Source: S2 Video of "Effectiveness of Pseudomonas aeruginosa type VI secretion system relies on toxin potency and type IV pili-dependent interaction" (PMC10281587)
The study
The authors build P. aeruginosa strains altered in the Gac/Rsm regulatory pathway, which partly controls T6SS genes, and ask how T6SS activity, individual toxins and cell contact affect competition between attacker and prey bacteria. The T6SS is a contact-dependent machine with a contractile sheath, TssBC, that injects toxins into neighbouring cells.

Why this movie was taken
It is one of three matching movies (ΔrsmA, ΔretS, ΔrsmAΔrsmN) used to look at the H1-T6SS in live cells. This one shows the ΔretS mutant, which lacks the sensor kinase RetS. Red is TssB1, a sheath protein of the H1-T6SS, fused to mScarlet-I at its native chromosomal locus. Cells were spotted on LB agar, inverted onto cover glass and imaged after about 3.5–4.5 h at 37°C. Single panel, 30 frames, one every 4 s (about 2 min). Field about 15.6 x 13 µm; scale bar 2 µm. No clock is printed.

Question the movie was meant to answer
How is labelled TssB1 distributed in ΔretS cells, and does this change over time?

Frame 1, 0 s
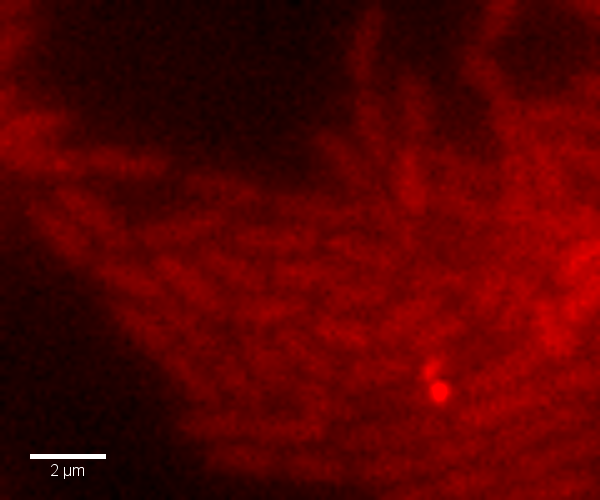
These are rod-shaped *P. aeruginosa* cells packed into a sheet, each able to build the H1-T6SS. In this machine, TssB1 and TssC1 polymerise from a membrane-anchored baseplate into a sheath around an Hcp tube with a toxin-loaded tip. From other work, the sheath contracts within milliseconds to about half its length, driving the tube outward (*V. cholerae*, PMC5511345). The ATPase ClpV1 then recycles the subunits, over tens of seconds in *V. cholerae* (PMC4632598) and up to about two minutes in *P. aeruginosa* (PMC6657622). RetS normally restrains GacS. Without it, Gac signalling should raise the small RNAs RsmY and RsmZ, which sequester RsmA and RsmN and relieve their repression of T6SS genes. The movie asks whether this larger supply of TssB1 is assembled into sheaths, and whether those sheaths turn over. At one frame per 4 s, contraction itself would be missed, but assembly and disassembly could be followed.

At the start, most TssB1-mScarlet-I is spread through the cytoplasm, outlining the rods, so the cells hold a pool of sheath protein that is mostly unassembled at this resolution. The brighter areas where cells crowd may reflect overlapping layers rather than more expression. One compact, roughly 0.5 µm focus, with a fainter one beside it, shows TssB1 concentrated locally. It is probably a sheath, contracted or seen end-on, but a stable aggregate remains possible; its persistence or loss will help distinguish these.

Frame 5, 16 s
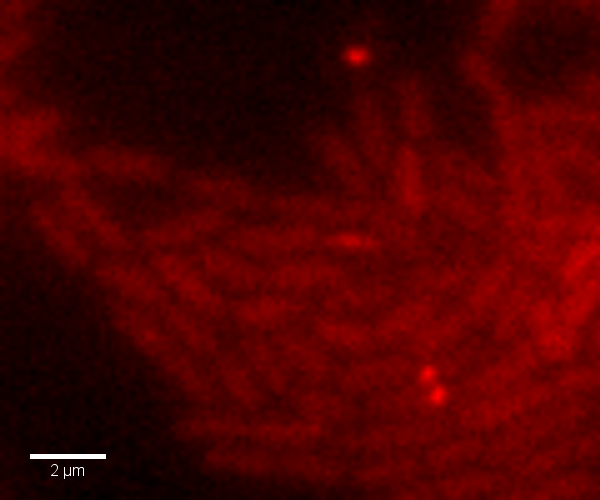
The cells are now turning their TssB1 pool over, building new sheaths in some places while an older structure shrinks. In the rod projecting into the open area, TssB1 gathers into a focus by 8 s that brightens through 16 s and lies roughly across the cell's width. Meanwhile the diffuse signal along that cell fades far more than in nearby rods, as expected if soluble TssB1 is drawn into one sheath, though the cell shifting out of focus could contribute. Inside the sheet, a streak about 1 µm long along a cell axis emerges at 12 s and strengthens by 16 s, probably another assembling sheath.

The brightest initial focus dims and shrinks, mostly after 8 s, while its neighbour persists and becomes more compact. Bleaching alone should have dimmed both, so the brighter one is probably a contracted sheath being dismantled by ClpV1, which makes a stable aggregate less likely. No contraction was captured, so firing remains inferred.

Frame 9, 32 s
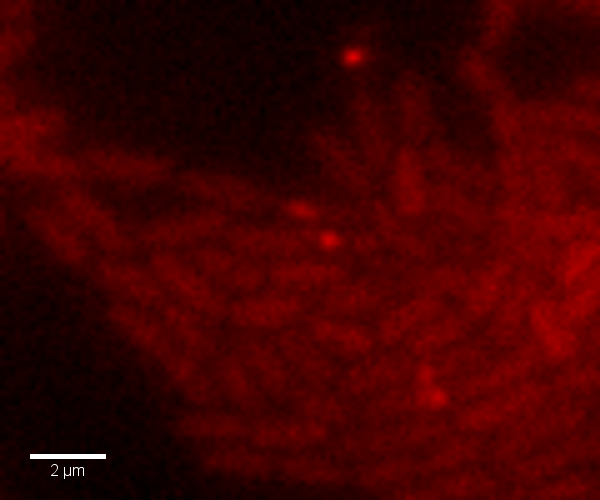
The cells now seem to carry sheaths through assembly and dismantling, each out of step with its neighbours. The axial streak, just over 1 µm long, holds through 20 s, then breaks up. At 28 s its cell keeps only a weak focus at the pole that abuts the next rod end to end. That focus is brighter than the streak by 32 s, while diffuse TssB1 in the rest of the cell drops. A sheath that had simply contracted should not gain so much signal, so a new sheath growing at that pole is somewhat likelier, though a contracted one tilted into focus remains possible at 4 s sampling.

Alongside, in what is probably an adjacent cell, a short TssB1 structure appears by 28 s and persists, and that cell's diffuse pool falls by about a tenth, as expected if its subunits are being used. It could be a response to a neighbour's firing, as known from *P. aeruginosa* sister cells (PMC4632598), but coincidence is equally possible.

The older paired foci both fade, mostly by 24 s. The fainter one nearly disperses, whereas the brighter one loses about half its signal and stays compact, so both look like sheaths under partial disassembly, probably by ClpV1. The focus in the projecting cell stays bright, so bleaching alone cannot explain these losses.

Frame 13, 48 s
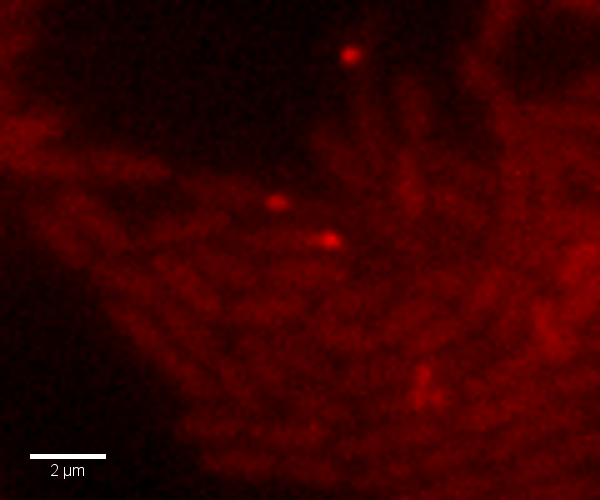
The adjacent cell has probably extended and fired a sheath. Its short TssB1 structure lengthens to about 1 µm by 36 s and stays long at 40 s, while the cell's diffuse pool ends about a fifth below its starting level. By 44 s the structure has become a compact focus about half as long, at the cell pole that abuts another rod, brighter again at 48 s. Lengthening over seconds, then collapse within one frame interval, fits assembly followed by contraction. Because sheaths shorten toward their baseplate, that pole is probably where the machine was anchored, though toxin delivery was not shown.

In the cell that held the first streak, the pole focus brightens to 44 s while diffuse TssB1 in the rest of the cell falls by about a quarter, so it is probably a growing sheath seen obliquely. At 48 s an axial tail appears on the far side of the same pole, inside the abutting rod, whose own diffuse signal begins to drop. The tail is therefore probably a second sheath, built by the neighbour where the two cells touch. Dueling of this kind between sister cells is known in Δ*retS* *P. aeruginosa* (PMC11323562), but no trigger is visible here.

The remnants of the older pair were not fully cleared: one focus fades further, while a weak streak beside it becomes clearer, perhaps reassembly. The projecting cell's focus, bright for about 40 s, is either a long-lived sheath or an aggregate.

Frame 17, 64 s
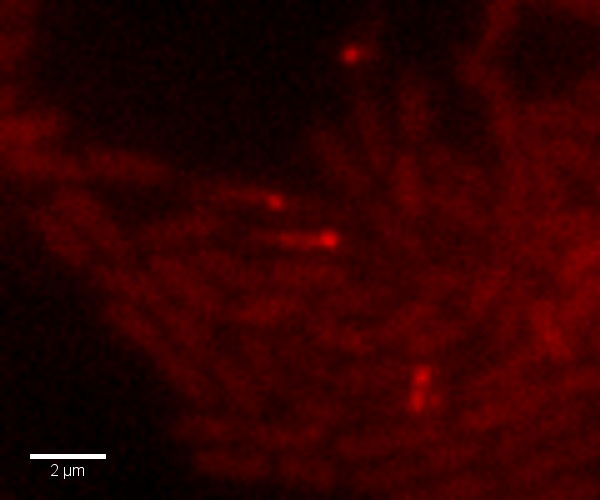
The cells abutting earlier TssB1 structures are now building their own sheaths. In the central end-to-end pair, the tail lengthens away from the shared pole to about 1.2 µm, mostly before 56 s, lying wholly within the abutting rod. That rod's diffuse pool falls by about a tenth, while the bright focus across the boundary stays put in the first cell. Together they span 1.6–2 µm, but they are probably two sheaths in two cells rather than one: in wild-type *P. aeruginosa*, no more than one sheath per cell was seen at a time (PMC6657622). Growth away from the contact fits a baseplate there, since in *V. cholerae* subunits add at the end distal to it (PMC5511345).

In the cell that probably fired, the compact pole focus holds once general bleaching is allowed for. A thin tail of over 1 µm, faint at 60 s and clear at 64 s, extends from it into the next rod beyond that pole. This again looks like a neighbour assembling a sheath at the contact, 16–20 s after the collapse. It resembles the tit-for-tat response, though timing alone does not prove one.

The weak streak by the older pair also builds, brightest at 56–60 s, then appears as two end-to-end segments about a cell width apart: sheaths in adjoining cells, or one breaking up. Reassembly is therefore likelier than lingering remnants. The projecting cell's focus persists unresolved.

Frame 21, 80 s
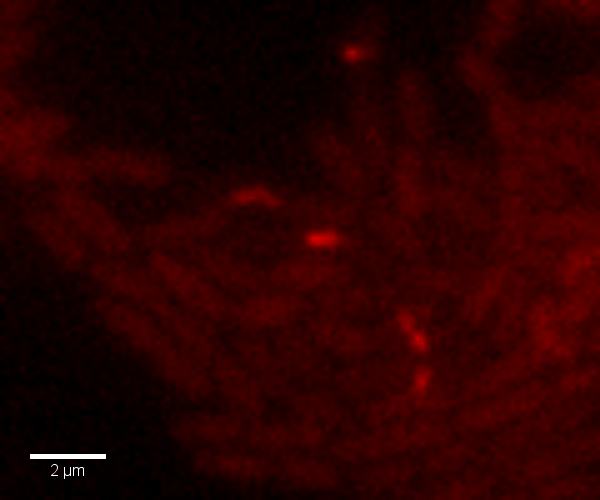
The rod that answered across the central contact has probably fired. Its sheath thins by 68 s and collapses by 72 s into a bright lobe about 0.5 µm long against the shared pole, while the neighbour's focus on the other side keeps its signal. Shortening to about half while the lobe brightens fits contraction toward a baseplate at the contact better than dismantling, although a faint tail lingers to 72 s and the stroke itself was not captured. The bright rod about 1 µm long is therefore probably two contracted or compact sheaths, one on either side of the boundary. The firing cell's diffuse pool keeps falling, so some of it may already be rebuilding.

In the other end-to-end pair, the second cell's sheath peaks at 72 s, when it and the first cell's focus make a bent line of about 1.6 µm, then shortens by 80 s. The bend is explained by two sheaths in two rods lying at an angle. The first cell's focus fades over the same frames as diffuse TssB1 in that cell returns to its starting level, good evidence that sheath subunits are released, probably by ClpV1.

By the older pair, the outer of the two segments disappears while the inner holds, so one sheath is probably disassembling independently of the other. Beyond the inner end, a focus appears at 68 s as its cell's diffuse pool falls; by 80 s a second lobe extends obliquely from it, a longer sheath or another in the next cell. Nothing shows what triggered it. The projecting cell's focus persists.

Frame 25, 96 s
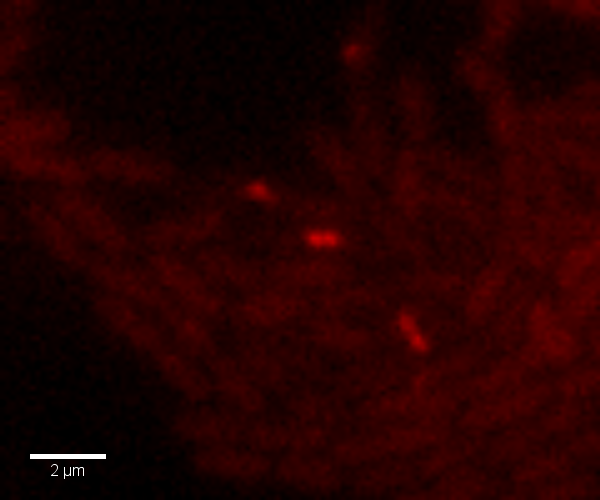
The cells are now clearing some sheaths while holding others steady. The projecting cell's long-lived focus finally dims, most clearly by 92 s, and looks more diffuse by 96 s, while diffuse TssB1 along that cell rises. Because the central structures stay bright, bleaching alone cannot explain this; slow sheath disassembly now looks likelier than a stable aggregate, though a focus shift remains possible.

In the rod abutting the cell that fired first, the shortening sheath gathers between 84 and 88 s into a compact focus near the shared pole, brightest at 92 s. The focus gains about three-quarters in one frame interval as the outer arm retracts, which fits contraction toward the contact, as in the central pair. The first cell's own focus is nearly gone and its diffuse pool is back at its starting level, so that cell has probably recycled its sheath.

The older pair's last remnant vanishes gradually by about 92 s, as expected for disassembly. Nearby, the oblique structure fills in to about 1 µm by 84–88 s, then holds. Its two lobes lie about 0.6–0.7 µm apart, and diffuse signal drops in the two adjacent rods it touches, first in one and then in the other, so it is probably a sheath in each.

The central rod stays about 1 µm but is now clearly two-lobed, with one lobe on each side of the boundary between its two cells. ClpV1 has apparently not yet dismantled either.

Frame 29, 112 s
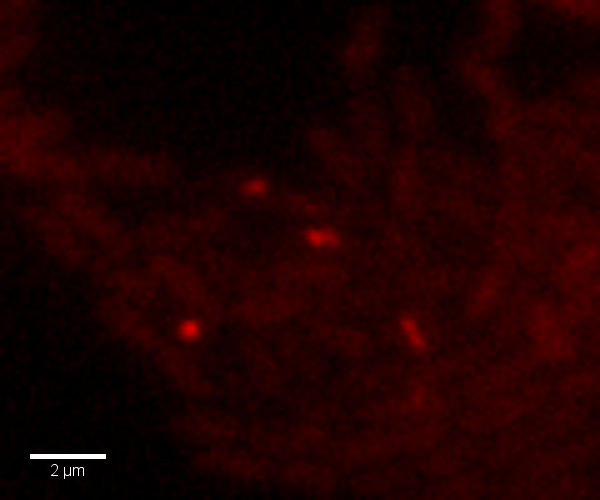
The cells keep starting sheaths while dismantling others. Near the sheet's edge, TssB1 gathers into a focus at 100 s that brightens steadily to 112 s without lengthening, probably a sheath assembling across the cell or seen end-on, though a growing aggregate would look similar.

Below the oblique structure, a cell may have run a fast cycle: a faint spot at 100 s becomes a thin streak of about 1 µm at 104 s, a compact focus at 108 s, and a weaker one by 112 s. That order suggests assembly, firing and the start of disassembly, but the signal is weak.

The projecting cell's focus has dispersed by about 104–108 s, leaving diffuse TssB1 around its site, which strengthens the disassembly reading over a stable aggregate. In the central pair, the lobe in the cell that held the original focus dims from 108 s, as diffuse TssB1 in that cell partly recovers; the lobe across the boundary, left by the rod that fired second, holds. The first of the two is therefore probably being recycled. The oblique structure dims no faster than the surrounding cells, so it is not visibly being dismantled.

In the cell that fired first, a faint arm reappears by 108 s near where its first sheath grew, separate from the neighbour's focus. With its pool restored, the cell may be assembling again, though the arm is weak.

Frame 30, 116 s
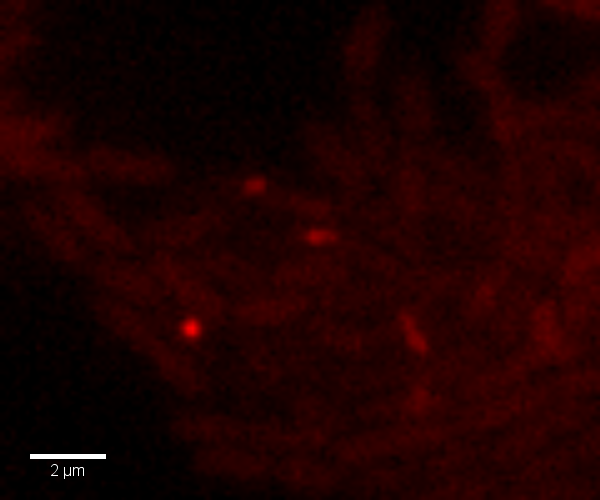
The cells appear to be dismantling some older sheaths while the newest TssB1 structure keeps growing. Both lobes of the central rod dim, the one at the originally fixed end, in the first cell, staying the weaker; it continues an earlier decline, as expected if ClpV1 is extracting subunits. One lobe of the oblique structure also weakens, whereas the other, and the focus in the rod abutting the cell that fired first, change little beyond general bleaching. The focus near the sheet's edge stays compact and still brightens, so uniform bleaching or focus loss cannot easily explain the selective fading. Steady growth favours an assembling sheath seen end-on over one already contracted, but an aggregate remains possible. Over 4 s each change is small.

Across the two minutes, these ΔretS cells keep most TssB1 diffuse while a few build sheaths that appear, lengthen, shorten and disappear. Twice, a structure at one cell's pole was followed by a sheath in the rod touching that pole, while each cell's diffuse pool fell. The pool is therefore being used for dynamic assembly, often at cell contacts, with firing inferred rather than resolved. Without a RetS-positive strain here, the movie cannot show how much RetS loss increases this activity.

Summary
The H1-T6SS polymerises TssB1 with TssC1 into a sheath, fires by contraction, and recycles subunits through ClpV1 (known from other work). These ΔretS cells kept most TssB1 diffuse, while a few built sheaths, often where two cells touched. In the projecting cell, TssB1 gathered into a focus by 8 s as its diffuse signal fell. The focus dispersed by 104–108 s, and diffuse signal returned along the cell by 116 s. In the central end-to-end pair, one cell's streak gave way to a focus at the shared pole by 28–32 s; from 48 s the abutting cell grew a sheath of about 1.2 µm from the same contact, which collapsed toward it at 68–72 s. In a second pair, one cell's sheath collapsed to the shared pole at 40–44 s; the next cell's sheath grew from 60 s and became a compact focus at 84–88 s. These three collapses were probably firings. Of the two initial foci, one nearly dispersed by 28 s and the other halved by 24 s and was gone by about 60 s; structures beside them disassembled by 92 s. An oblique structure, probably sheaths in two cells, formed at 68–88 s, and an edge focus appeared at 100 s and was still brightening at 116 s.

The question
TssB1 is mostly diffuse in the cytoplasm, with a few cells also carrying compact foci or rods about 0.4–1.2 µm long, which can look up to 2 µm long where sheaths in two cells lie end to end. This distribution changes within seconds. The movie answers both parts clearly: compare 0, 32, 64, 96 and 116 s, where bright structures appear, lengthen, shorten or vanish while others persist. General dimming, to about 40% by the end, is probably bleaching, but it cannot explain new structures or the returning diffuse signal. The mechanism is only partly answered: firing is inferred from shortening between frames (40–44, 68–72, 84–88 s), ClpV1 is not labelled, and foci seen end-on, contracted sheaths and aggregates look alike. Without a RetS-positive comparison here, the effect of RetS loss cannot be judged; in other work, RetS-positive cells also duel but with lower expression and fewer sheaths (PMC11323562).

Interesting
First, diffuse TssB1 fell in cells as their sheaths formed and rose again on dispersal. Allowing for bleaching, the projecting cell lost about half and regained it; the first cell of the second pair lost about a fifth by 44 s and regained it by 80–88 s; the central cell that fired lost over a third. One structure may use much of a cell's soluble pool, limiting simultaneous sheaths. Fairly sure of the pattern; the projecting cell may also have shifted focus. Test: measure total fluorescence per cell in z-stacks, varying TssB1/TssC1 supply.

Second, compact structures lasted very different times: about 40 s for the first cell's focus in the second pair, but over 80 s for the projecting cell's focus and the central pole focus. In wild-type *P. aeruginosa*, one assembly–disassembly round averaged about 144 s (PMC6657622). Some sheaths may wait before firing, or ClpV1 may reach them late. Sure of the range, unsure of the cause. Test: image labelled ClpV1 with TssB1 at sub-second intervals, alongside ΔclpV1.

Third, in two end-to-end pairs, a sheath appeared across the shared pole about 16–20 s after its neighbour's structure had become a pole focus. This resembles dueling between sister cells, which in other work depends largely on H2-T6SS activity (PMC11323562), unlabelled here. Moderately sure that two cells are involved; unsure one triggered the other. Test: label the envelope and TssB2, and compare with H2-T6SS-inactive cells.

